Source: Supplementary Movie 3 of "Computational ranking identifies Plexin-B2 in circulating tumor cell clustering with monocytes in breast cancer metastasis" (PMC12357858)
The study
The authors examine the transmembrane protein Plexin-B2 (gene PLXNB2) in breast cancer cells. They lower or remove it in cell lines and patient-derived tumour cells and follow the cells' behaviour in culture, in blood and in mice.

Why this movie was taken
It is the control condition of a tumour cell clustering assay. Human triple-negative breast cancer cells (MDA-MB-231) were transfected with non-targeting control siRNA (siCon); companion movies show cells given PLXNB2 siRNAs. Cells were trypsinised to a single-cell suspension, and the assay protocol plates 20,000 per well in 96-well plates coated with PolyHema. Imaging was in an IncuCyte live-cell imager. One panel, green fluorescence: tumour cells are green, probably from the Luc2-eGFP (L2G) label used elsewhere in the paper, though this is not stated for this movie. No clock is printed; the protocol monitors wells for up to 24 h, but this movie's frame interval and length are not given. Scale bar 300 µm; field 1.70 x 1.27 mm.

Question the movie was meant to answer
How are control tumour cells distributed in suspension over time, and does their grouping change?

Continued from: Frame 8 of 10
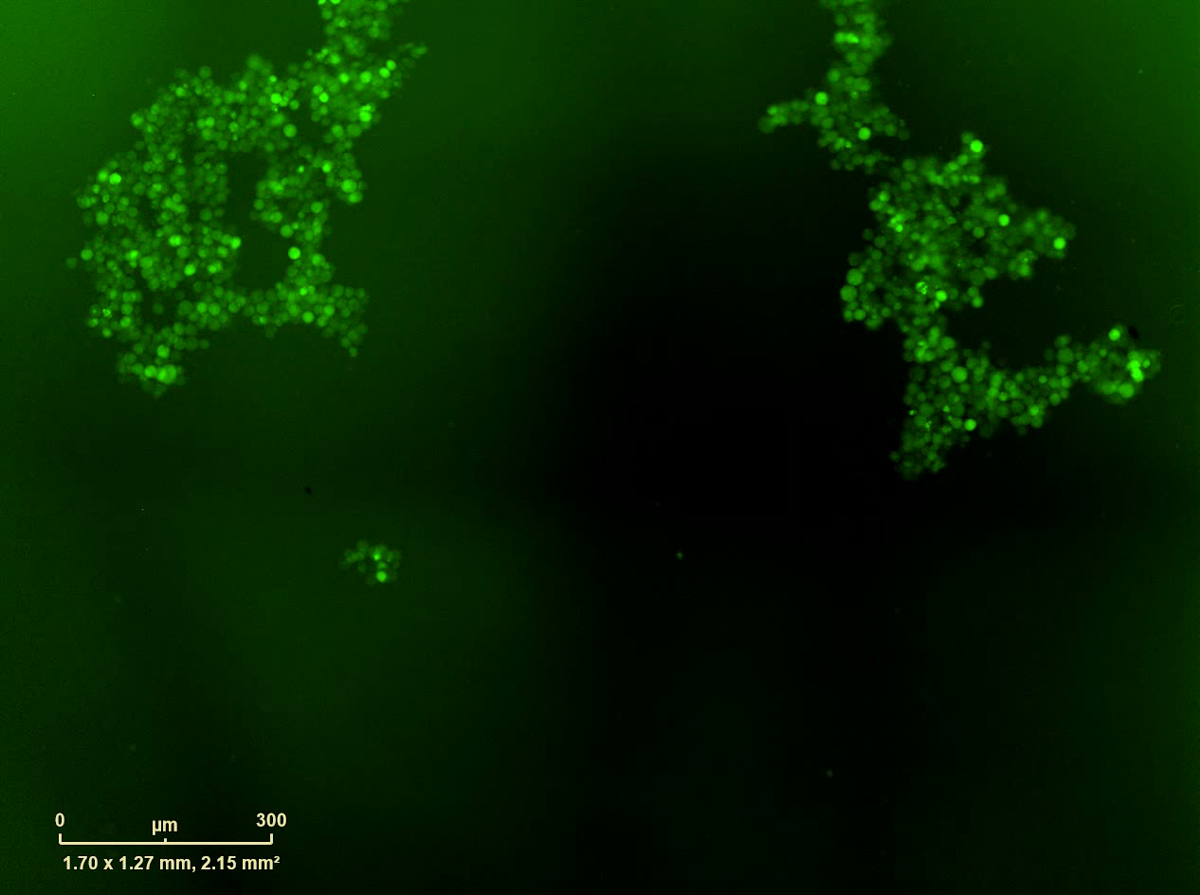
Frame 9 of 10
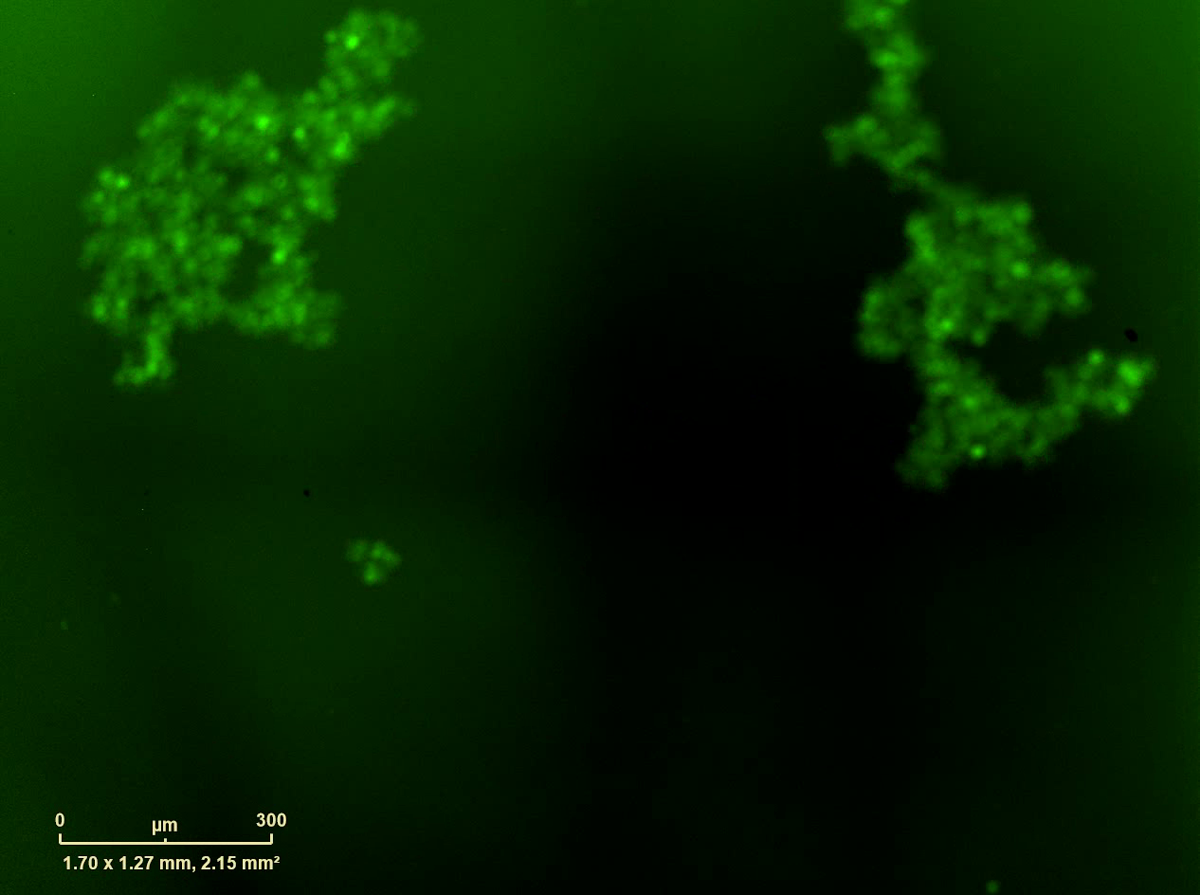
The sheets are tightening by drawing their own parts together. The left sheet loses about 18% of its footprint, shrinking along both axes while turning only about 5°. Its width falls from about 415 to 365 µm, its enclosed hole shrinks to a small remnant, and the end of its upper arm comes into view. In the right raft, both halves move the same way but unequally: the lower lobe shifts about 40 µm, while the upper body travels about twice as far and turns about 12°. This closes the mouth of the bay between them from roughly 150 to 90 µm, and a projecting tip settles into the upper margin. Defocus would widen outlines and could veil small gaps, but it cannot explain this convergence. With so little turning in the left sheet, contraction fits better than swirling. New contacts, perhaps with actomyosin pulling, probably reduce free edge; uneven flow remains possible.

The upper lobe moves about 70–90 µm yet stays joined by a thin strand, so the link I called possibly broken probably held. The small isolated cluster stays in place. Blurred cell outlines mean flattening cannot be judged here.

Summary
Control tumour cells denied a surface to grip first gathered, then held on to each other. The movie has no clock, so times are frame numbers; frame 10 repeats frame 9. In frame 1 most cells were separate spheres about 15 µm across, among pairs and small groups. By frames 2–3 they formed rafts of tens to hundreds with few strays; bulk fluid movement probably brought them together, since rounded cells have little traction and more cells appeared than division should supply. From frame 4, rafts behaved as soft, cohesive sheets. Recognisable cells kept their neighbours while lobes hinged, travelled and re-joined (frames 5–8). The left sheet enclosed a cleft as a hole in frame 6 and shrank in every interval from frame 5 to frame 9, losing about 40% of its footprint in all, although its turning reversed direction. Its fluorescence per area rose meanwhile, as expected if cells crowd and stack, though reporter changes could contribute. Surface adhesion proteins regained after trypsin, helped by actomyosin tension, could explain this, but neither is imaged and uneven flow remains possible. At frame 9 the aggregates were still irregular, with arms and a deep bay, so compaction was incomplete.

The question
Partly answered. Control cells went from largely dispersed (frame 1) to broad rafts (frame 3), then to two large aggregates with two small clusters and few strays (frames 5–7), and finally one small cluster (frames 8–9), so their grouping clearly increased. Shape retention during transport and lobe re-joining (frames 4–8) show that many contacts persisted. The movie does not cleanly separate adhesion from collection by flow: rafts crossed the field boundary, and cells that left cannot be counted as having joined clusters. Defocus in frame 9 limits judgement of cell flattening. Without a clock there is no rate, and without the knockdown wells this movie cannot show a role for Plexin-B2.

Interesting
First, one small isolated cluster stayed nearly in place while large sheets moved, and became tighter: its longest extent fell from about 108 µm (frame 4) to 86 µm (frame 8), before the defocus. This could be intrinsic compaction with little flow, or weak tethering to the floor. Confidence is moderate in the tightening, low in its cause; tracking it with tracer beads and a myosin inhibitor would test this.

Second, aggregates shrank but kept arms and remnants of holes instead of rounding up. Contacts may resist rearrangement, making the tissue more solid than liquid. Confidence is moderate; longer imaging, fusion assays and E-cadherin expression could show whether stronger adhesion speeds rounding or locks shapes.

Third, unusually large cells, up to nearly 30 µm, remained within aggregates (frames 3–8). They may be polyploid cells that adhere as well as their neighbours, which might let them travel in clusters. Incorporation is fairly clear, polyploidy is a guess; DNA staining and sorted-size mixing assays would test ploidy and any difference in adhesion.

